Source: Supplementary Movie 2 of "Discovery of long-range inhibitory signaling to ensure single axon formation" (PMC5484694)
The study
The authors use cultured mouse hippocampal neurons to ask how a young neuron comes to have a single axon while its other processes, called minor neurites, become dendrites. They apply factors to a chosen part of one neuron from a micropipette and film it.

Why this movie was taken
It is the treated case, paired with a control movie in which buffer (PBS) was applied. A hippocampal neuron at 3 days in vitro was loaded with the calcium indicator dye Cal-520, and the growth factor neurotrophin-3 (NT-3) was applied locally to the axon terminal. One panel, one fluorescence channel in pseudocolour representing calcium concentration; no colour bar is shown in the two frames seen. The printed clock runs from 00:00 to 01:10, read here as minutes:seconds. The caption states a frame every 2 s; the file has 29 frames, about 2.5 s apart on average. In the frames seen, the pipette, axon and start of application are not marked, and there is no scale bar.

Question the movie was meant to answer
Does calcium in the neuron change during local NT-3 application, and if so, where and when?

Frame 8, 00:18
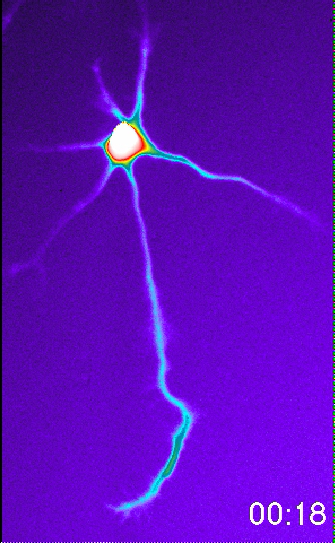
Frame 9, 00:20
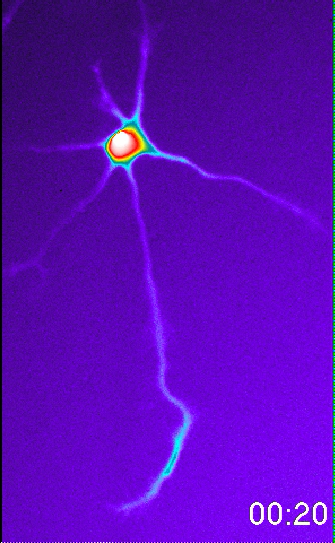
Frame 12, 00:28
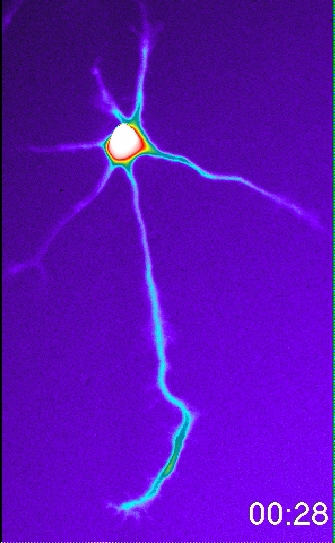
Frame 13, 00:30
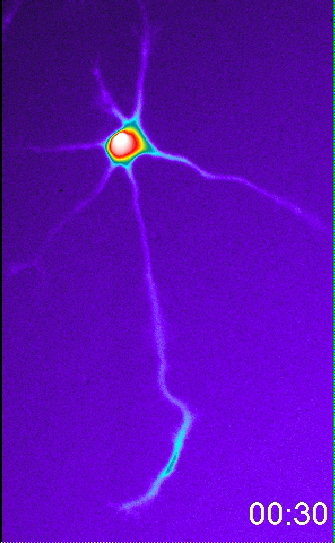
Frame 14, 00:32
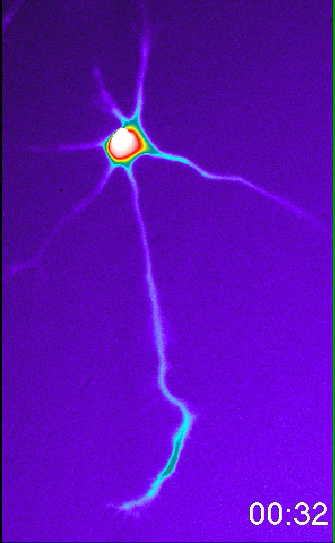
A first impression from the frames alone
The transients reach every minor neurite as fast as the soma, so this looks like a cell-wide broadcast rather than a tip-to-soma wave. Frames: in the large events (frames 8, 12, 16, 25, 29) axon tip, soma and minor neurites all rise within one frame interval, and the three well-sampled recoveries (9, 13, 26) fall together with no front. Knowledge: depolarization can open calcium channels throughout a small neuron in far less than 2 s, while simple diffusion along the axon would take much longer. Inference: if calcium restrains the minor neurites, it could act inside each neurite directly instead of being relayed from the soma. The axon would then need some other protection, because its calcium rises as well. Sampling cannot exclude a fast regenerative wave.

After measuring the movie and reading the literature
Large calcium flashes fill the whole neuron together
In the one growth-factor-treated neuron filmed, 5 of 5 large calcium rises appear in the axon, cell body and all other branches in the same frame, arguing against the slow axon-to-cell-body wave the authors proposed; the cause is untested, smaller rises are not uniform, and a referee had already noticed the simultaneity.

The needed tests cannot be run here: fast line scans, a voltage record, and sodium- or calcium-channel block. Everything below concerns one NT-3 neuron and one PBS neuron.

The paper argues that a growing axon restrains its sister neurites by calcium waves running from its tip to the cell body. The first reader saw flashes that looked simultaneous. For large events that is right: in 5 of 5 (frames 8, 12, 16, 25, 29) axon, soma and every minor neurite rise in the same frame, well above blank-trace noise, without drift or background change. The distal minor neurites respond less in frame 8. The PBS neuron shows no such events.

Other measurements narrow the claim. Recovery is together in 3 of the 4 frames that follow a large event, not in frame 17. In the 24 other frames, soma and distal minor neurites are uncorrelated (r=0.06): three frames show minor neurites up with a flat soma (4, 15, 19), three the reverse (14, 17, 23). In frames 4 and 15 the axon is slightly up while the soma is flat, which an axon-before-soma order would also give, though distal minor neurites are as high or higher. My earlier reading of frame 22 as a soma that barely moved was a baseline error and is withdrawn.

The two axon ends correlate at 0.984. Over about 170 um, simulated crossing times of 1.6 s or more fit in at most 0.1% of runs, 0.8 s in at most 3.4%, 0.4 s in up to 18%. That argues against the 50-100 um/s the authors assumed, not against a faster wave. The model assumes equal kinetics at both ends.

Synchronous onset with faster decay in thin neurites reproduces the soma-to-neurite correlation (0.81 simulated, 0.77 observed); identical kinetics do not. Depolarized hippocampal neurons show calcium first in dendrites and last in the nucleus (PMC9795003). Cell-wide depolarization is therefore the best explanation (about 65%), but inferred; a fast wave or several event types remain possible, and store-release inhibitors abolished the mean somatic rise in the paper. Whether NT-3 triggered the events is open. Direct calcium action in minor neurites is not supported, since phospho-CaMKI did not rise there, although RhoA activity did.

As an observation it is not new: Reviewer 2 wrote in the published peer review file that soma and minor-neurite calcium seemed simultaneous with or prior to the wave. What is added is a delay bound and the small-event pattern.

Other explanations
1. Axon-to-soma store-release wave at 50-100 um/s (authors' reply), crossing in about 1.7-3.4 s. For: inhibitors; frames 4 and 15 (axon slightly up, soma flat), but distal minor neurites are as high or higher in both. Against: delays of 1.6 s or more fit in at most 0.1% of runs. About 7%.
2. Faster regenerative wave, crossing in about 0.4 s or less: fits up to 18% of runs at 0.4 s; sampling cannot exclude it. About 20%.
3. Two or more event types (some peripheral, some axon-soma only, some global), as the paper's 'occasionally to the minor neurites' implies: fits the small-event r of 0.06; not separable from phase sampling at 2.5 s. About 25%, overlapping with 2 and with the best explanation.
4. Whole-field artefact (flicker, focus, drift, rescaling): background steady, drift small, regions reverse rank. About 2%.
5. Events not triggered by NT-3 (spontaneous or network): 1 treated and 1 control neuron, application onset unmarked, activity already in frames 4-6. Trigger unresolved, about 40%.

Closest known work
Nearest: PMC5484694, the source, opened with its Peer Review File: Reviewer 2 states the same observation; left as new are only a delay bound and the small-event pattern, from one neuron. PMC9795003 (opened): 30 Hz imaging of depolarized cultured hippocampal neurons, dendrites first and nucleus last; same kind of cell and order of rise, but field stimulation or KCl, no NT-3, no polarity question. PMC6491837 (opened, review): repeats the axon-to-soma wave model; the passages read do not discuss synchrony. PMC5214882 (not opened, abstract only): local netrin-1 on axons with signals in both directions. PMC4877528, PMC9399774 (not opened, abstracts only): spontaneous activity in developing cortical neurons.

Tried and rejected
Soma centre as readout (saturated). 'Soma barely up in frame 22' (removed after detrending). Uniform recovery as proof (frame 17 fails). Strict synchrony with identical kinetics everywhere (simulated r 0.96-1.00 against 0.77 observed). Delay bound retested over event number, amplitude spread and timing; 0.8 s loosened from at most 1.4% to at most 3.4%. Linear calcium amplitudes (colour scale only ordinal). Flicker, focus, drift. Other movies not opened: FRET, HeLa, optogenetic or growth recordings. Searches found no independent fast-imaging test of the NT-3 wave.

